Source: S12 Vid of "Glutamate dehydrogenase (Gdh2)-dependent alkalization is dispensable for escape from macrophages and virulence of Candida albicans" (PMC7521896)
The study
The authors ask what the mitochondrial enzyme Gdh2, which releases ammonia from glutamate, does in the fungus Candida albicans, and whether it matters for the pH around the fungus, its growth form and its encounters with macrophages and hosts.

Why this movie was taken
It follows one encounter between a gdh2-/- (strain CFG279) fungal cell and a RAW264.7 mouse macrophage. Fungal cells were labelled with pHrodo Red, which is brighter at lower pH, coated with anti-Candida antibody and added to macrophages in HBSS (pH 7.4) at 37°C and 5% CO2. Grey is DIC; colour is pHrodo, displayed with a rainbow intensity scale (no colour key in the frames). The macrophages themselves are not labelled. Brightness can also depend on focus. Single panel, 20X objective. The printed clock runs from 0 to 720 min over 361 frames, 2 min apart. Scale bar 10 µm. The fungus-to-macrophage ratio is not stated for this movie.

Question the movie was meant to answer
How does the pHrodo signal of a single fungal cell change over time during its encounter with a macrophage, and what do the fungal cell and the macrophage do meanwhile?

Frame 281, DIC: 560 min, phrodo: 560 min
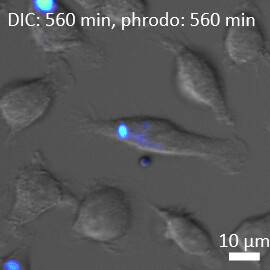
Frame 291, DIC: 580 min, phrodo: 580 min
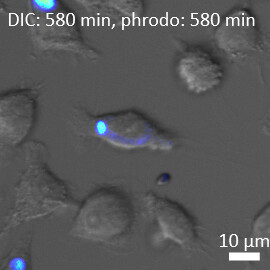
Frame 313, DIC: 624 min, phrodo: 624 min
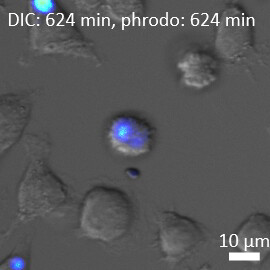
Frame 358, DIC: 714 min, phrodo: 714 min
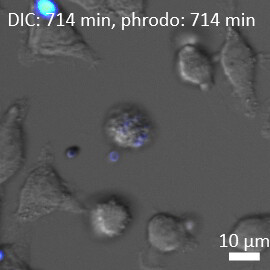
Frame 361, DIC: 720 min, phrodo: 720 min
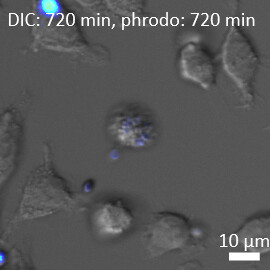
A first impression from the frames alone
PHrodo on the expelled yeast and in the host macrophage collapses together within one 2-min step. Seen: the yeast sits outside the host outline, still intensely bright, from about 656 to 672 min. By 674 min its signal has dropped about tenfold to a thin ring, the host's own label has about halved, and the labelled strand between them is gone. A bright fungus in another macrophage is unchanged, so a global illumination or focus change is unlikely. Established: the dye should be dim in pH 7.4 medium, so the brightness outside implies a sealed acidic compartment. Inference: the yeast was still wrapped in host membrane continuous with, or failing together with, the host's acidic compartments. Rupture then dissipated every proton gradient at once. An abrupt pH loss of this kind comes from host membrane failure rather than fungal ammonia, and could be mistaken for fungal neutralisation if only fungal pixels were measured.

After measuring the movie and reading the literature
Acid signal on an escaped yeast collapses abruptly
In one filmed event, a yeast cell pushed out of a dying macrophage kept its bright acid-sensing signal for about 16-20 minutes, then lost it within two minutes together with a strand and band of signal leading into the host, which would fit the bursting of one shared compartment.

The collapse is real, but it is one event. The yeast reaches the edge of the rounded macrophage at about 652-656 min, then sits outside its outline and stays bright until 672 min. Two minutes later it is a dim ring. Its mean display signal falls from 35.2 to 5.0, against a usual step scatter of about 1. The remote fungus and background hold steady; sharpness falls only slightly.

The host part needs narrowing. In the same step the upper host band falls to a third and the strand to zero, and the difference map shows yeast, strand and band vanishing as one connected shape. A lower-right patch keeps 86% at that step, within its noise, but sinks to 62% over the next two frames and partly recovers. It lacks the abrupt loss; it is not untouched. The host label was also declining before the drop, and yeast and host signals rose slowly afterwards, which I cannot explain.

The best reading is that a single compartment, running from the extruded yeast back into the host, was breached. A labelled strand leaves the yeast from about 258 min, so I infer the hypha-containing phagosome. Lysis of the whole macrophage remains the main rival. No membrane marker, death dye, z-stack or pH-insensitive dye is available, so the breach is untested.

The fall may exceed neutralisation. The calibration changes about two-fold between pH 4 and 8, and ionophores roughly halve the signal, whereas the authors' plot of this cell falls about 4.7-fold, to below its level before uptake; the movie agrees. Escape of shed dye could contribute. But this compares one cell with population means, and bleaching could lower the endpoint.

The finding is largely in print. Fig 6B shows the frames on either side of the drop and plots it; the text attributes it to macrophage lysis and neutral medium. That is already a host-failure explanation, so the warning about mistaking it for fungal neutralisation adds little. Westman and colleagues showed that hyphal growth ruptures phagosomes and argued that sudden pH rises are not ammonia. Cryptococcus phagosomes lose dextran suddenly at expulsion. Lysosomal signal fades before membrane rupture in pyroptosis.

What remains is the delay between leaving the host outline and losing acidity, and the shared fate of yeast, strand and band. A screen that recovers this event found no match in four other pHrodo movies, but only about 36 of 221 hits were inspected and those movies end near 4 h. This is a modest refinement of a published event.

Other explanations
1. Whole-macrophage lysis dissipating all acid compartments (first reader's full wording; close to the authors' account): about 0.2. For: host rounded, blebbed and swollen; the patch also falls, later. Against: no abrupt step in the patch at 338 (0.86).
2. The yeast's own membrane fails and internal dye leaves or neutralises: about 0.08. For: filled disc becomes ghost-like ring. Against: does not explain strand and band loss. DIC before the drop is hidden by colour saturation, so untested.
3. Focus shift or illumination: about 0.05. For: focus does change brightness elsewhere (paper's asterisk; this yeast around 630-646 min), and sharpness falls slightly. Against: ring remains outlined, remote fungus steady, signal never returns. No z-stack.
4. Fungal ammonia neutralisation: about 0.01. Against: abruptness, host-side loss, gdh2-/- strain.
5. Bleaching: about 0.01 for the step; it would be gradual and global.

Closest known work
Nearest: PMC7521896 (source; opened in part), same event shown and plotted, explained by lysis and neutral medium. Left as new: only the 16-20 min interval bright outside, the shared fate of yeast, strand and band, and the patch, each n = 1.
PMC6134096 Westman 2018 (opened, passages): hyphal growth ruptures phagosomes, sulforhodamine leaks, pH rises; sudden rises argued not to be ammonia. Same mechanism; differs in being inside the macrophage.
PMC2920849 Johnston and May 2010 (opened, passages): dextran lost suddenly and completely on Cryptococcus expulsion. Same content-loss reading; differs in loss at expulsion, with membrane fusion and non-lytic exit.
PMC6294780 (opened, passages): LysoTracker declines 6-9 min before plasma-membrane rupture in pyroptosis; no fungus.
PMC3430864 Bain 2012 (opened): non-lytic expulsion of C. albicans, both cells viable; here the host looks moribund.
PMC9538179 (opened, passages): pHrodo-labelled fungi in macrophages for at least 3 h; no matching event in those passages.

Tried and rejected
Global focus, illumination or spliced-frame artefact: unlikely. Fungal ghosting in DIC: inconclusive, because colour contaminates the red channel and remote fungi show the same. Repeat search in four movies: no match in the part inspected; a first version returned no output. Abrupt loss of all host acidity at one step: not supported by the lower-right patch, though that patch fell over the next frames. Literature search for acidic microbe-containing compartments extruded from dying macrophages: no direct match.

